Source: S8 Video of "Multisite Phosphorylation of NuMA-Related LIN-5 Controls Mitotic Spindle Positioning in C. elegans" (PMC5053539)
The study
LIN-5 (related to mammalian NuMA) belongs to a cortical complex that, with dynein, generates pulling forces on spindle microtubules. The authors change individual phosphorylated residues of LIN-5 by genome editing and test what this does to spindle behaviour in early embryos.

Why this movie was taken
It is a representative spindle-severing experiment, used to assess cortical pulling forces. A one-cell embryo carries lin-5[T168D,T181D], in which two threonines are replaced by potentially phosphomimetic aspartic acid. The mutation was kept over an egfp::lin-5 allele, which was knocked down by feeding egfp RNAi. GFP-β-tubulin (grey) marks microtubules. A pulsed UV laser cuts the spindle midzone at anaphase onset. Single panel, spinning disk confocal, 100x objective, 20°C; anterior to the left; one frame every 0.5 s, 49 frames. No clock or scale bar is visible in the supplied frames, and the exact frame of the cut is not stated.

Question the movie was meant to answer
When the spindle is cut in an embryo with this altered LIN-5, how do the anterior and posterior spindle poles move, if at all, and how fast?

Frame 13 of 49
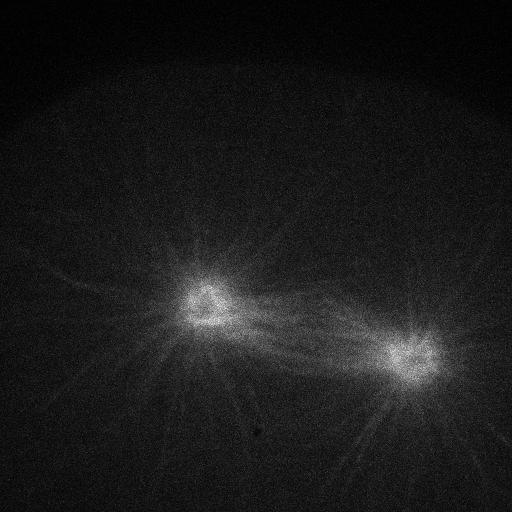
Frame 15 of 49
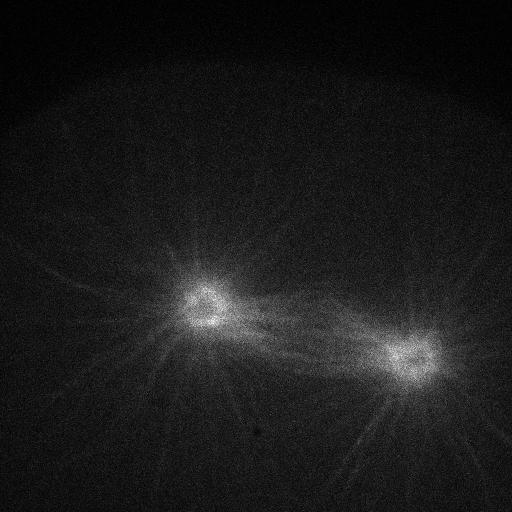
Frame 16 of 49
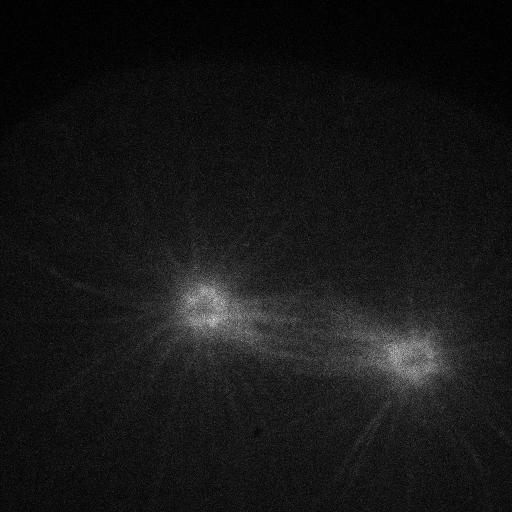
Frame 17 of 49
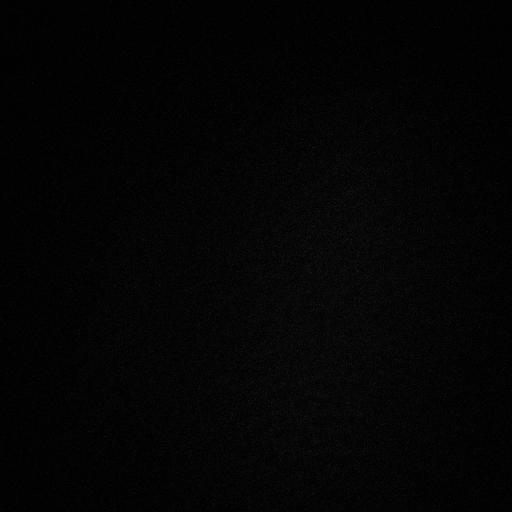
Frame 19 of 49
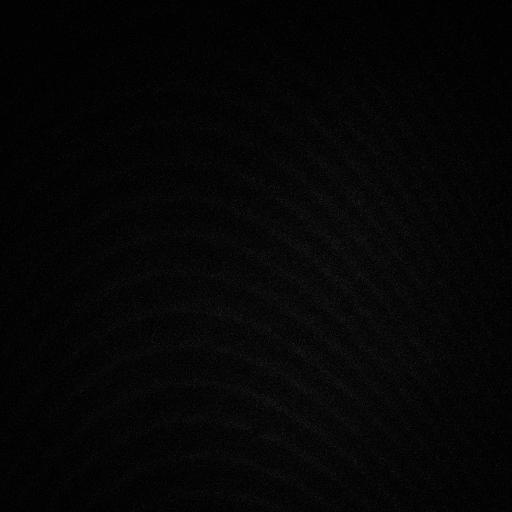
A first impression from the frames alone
The apparent cut hardly changes the speed of pole separation. Pole spacing grows about 0.7% per second in frames 8-16 and about 1% per second or slightly less in frames 20-49, with no fast phase. From established work, a spindle under tension should accelerate when cut. If sliding in the midzone were the main driver, cutting should slow it. Neither is seen. Inference: either net cortical pulling is so weak that the midzone barely restrains it, or residual bleached links still transmit force. The remaining creep after a visible gap still needs a motor. Candidates are residual LIN-5-dependent pulling, LIN-5-independent cytoplasmic dynein pulling on organelles, or pushing by unseen fibres. The notes treat the creep mainly as weak recoil or ordinary anaphase movement and do not ask what drives it once the midzone is gone.

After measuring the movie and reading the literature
Weakly pulled spindle barely speeds up when cut
In one LIN-5 mutant worm embryo the two spindle poles move apart only about 1.1 to 2 times faster after the laser cut than before it, but all five other cut embryos examined, including the one with a sister mutation, clearly sped up, so this is most simply one weakly pulled embryo with a short baseline, not evidence for a new motor.

When a C. elegans zygote spindle under cortical tension is cut, its poles spring apart. The first reader noted that in this lin-5[T168D,T181D] embryo they hardly change speed, and asked what moves them once the midzone is gone. The tests that would answer this (replicate and uncut mutants, dynein, GPR-1/2 or midzone inhibition) are not available here, so the motor remains untested.

The measurement broadly holds, in one of six severing movies. Separation is 0.088-0.146 um/s before the cut and 0.134-0.166 in the first nine clear frames after it, rising to 0.17-0.20 over 12.5 s. The ratio is 1.1-1.5 at first and 1.4-2.0 overall. Four earlier frames in another focal plane give 0.11 um/s. There is no fast phase and no jump across the dark interval. 'Hardly changes' is fair, 'unchanged' is not, and a 4 s baseline cannot separate a cut effect from normal anaphase acceleration. The scale is inferred; ratios do not depend on it.

Five of five other movies speed up: S2 about 12 fold, S3 24-33, S5 9-15, S9 at least 3.5. The closest comparison is S7, the alanine version of the same sites: 0.02-0.07 to 0.31-0.33 um/s, 4-15 fold. So in a sister mutant with the same reported phenotype a weak pull remains and the midzone restrains it. The broader reading, that the midzone hardly matters when LIN-5 is disabled, does not repeat in the one comparable movie.

Why S8 is slower than S7 is unexplained, and it runs against the group averages in Fig 4E. An incomplete cut is not favoured: at matched times the gap in S8 refills less (4%) than in embryos that spring apart (9-21%), which overturned my first impression. Poor knockdown is made less likely by Fig 6 and S8 Fig, though this embryo was not checked. Cytoplasmic dynein can move centrosomes without cortical GPR-1/2, but nothing here tests it.

The paper plots the weak movement and calls cortical force greatly reduced; it gives no pre-cut speed, and S6 Fig omits these mutants. Related work already describes nearly absent movement after cutting lin-5(RNAi) spindles and slow elongation without cutting. One technical caution: by my tracker, single-step peaks in S8 are nearly the same before (0.16-0.31) and after the cut (0.19-0.39).

Conclusion: a real but ordinary weak-force phenotype in one embryo.

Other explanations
1. Incomplete cut, or bleached but intact links (lowered from about 30% to about 15%). I first thought gap signal recovered faster in S8. At matched times it does not. Gap minus aster signal at equal distance, S8: -5.9 (0-1 s after the first clear frame), 0.0 (about 3.5 s), +1.1 (about 5 s), i.e. 4% of pre-cut +26.8. S3: 12%, S5: 9%, S9: 21% at about 5 s, and these embryos spring apart. The late 21% in S8 was at about 14.5 s, against 13% in S7 at about 19 s. Stumps look sharp and later fibres look like regrowth. Bleaching and cutting still cannot be fully separated.

2. Normal anaphase speed-up explains the modest rise (about 45%). S7 pre-cut nine-frame slopes vary with SD 0.03-0.06 and maxima 0.11-0.20 um/s, although some of that is a focus step near frames 25-26.

3. Leftover wild-type LIN-5 or mutant LIN-5 activity supplies the residual pull (about 30%). S8 Fig and Fig 6 show eGFP::LIN-5 signal lost after egfp RNAi while LIN-5 from the other allele persists. That makes poor knockdown less likely, but this embryo was not checked and the mutant protein is present at the cortex.

4. LIN-5-independent cytoplasmic dynein as main driver (about 15%). Established for centrosome centration, when cortical GPR-1/2 is depleted. Untested here.

5. Pushing by unseen fibres (about 5%), untested.

6. Tracking error hiding a several-fold change: rejected; the same tracker finds 4-33 fold in S7, S2, S3 and S5.

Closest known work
Nearest: PMC6214656 (same laboratory, passages opened). Same midzone ablation; Gα, GPR-1/2 or LIN-5 loss 'abolished significant force generation', and lin-5(RNAi) pole movements are 'nearly absent'. Same result in kind; RNAi rather than T168D,T181D, and no before/after comparison in the passages read.
PMC5053539 (source, opened): weak after-cut peaks in this genotype.
PMC4557309 (passages opened): uncut gpr-1/2 or lin-5 RNAi spindles separate at about 40-50 nm/s; S8 before the cut is 88-146 nm/s. Slow elongation with low cortical force is known; no cut.
PMC12621997 (passages opened): cutting the midzone speeds pole separation in otherwise normal embryos; GPR-1/2 loss reduces it; I saw no cut under GPR-1/2 loss.
PMC13448692 (passages opened): cites earlier cuts in wild type and gpr-1/2(RNAi); chromosome segregation pauses. Chromosomes, not poles.
PMC5552355 (passages opened): centration proceeds without GPR-1/2; different stage.
PMC2686839 (passages opened): ppk-1(RNAi) lowers after-cut peaks.
Left as new: only the before/after ratio in one embryo, which the sister allele does not share.

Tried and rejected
My earlier point that S8's gap refills faster: withdrawn, because it compared different times; matched times show 4% in S8 against 9-21% in S3, S5 and S9. Centroid tracking: shifted by refocusing and by loss of midzone fibres, replaced by registration with two masks. Stage drift: edge stable. Repeated frames: none. Scale of 0.16 um/px: gives control 3.4 um/s, about twice published. S9 pre-cut ratio of 59 (outward mask): not used, the other mask gives 3.5. S4 and S6 not opened (limit of five).

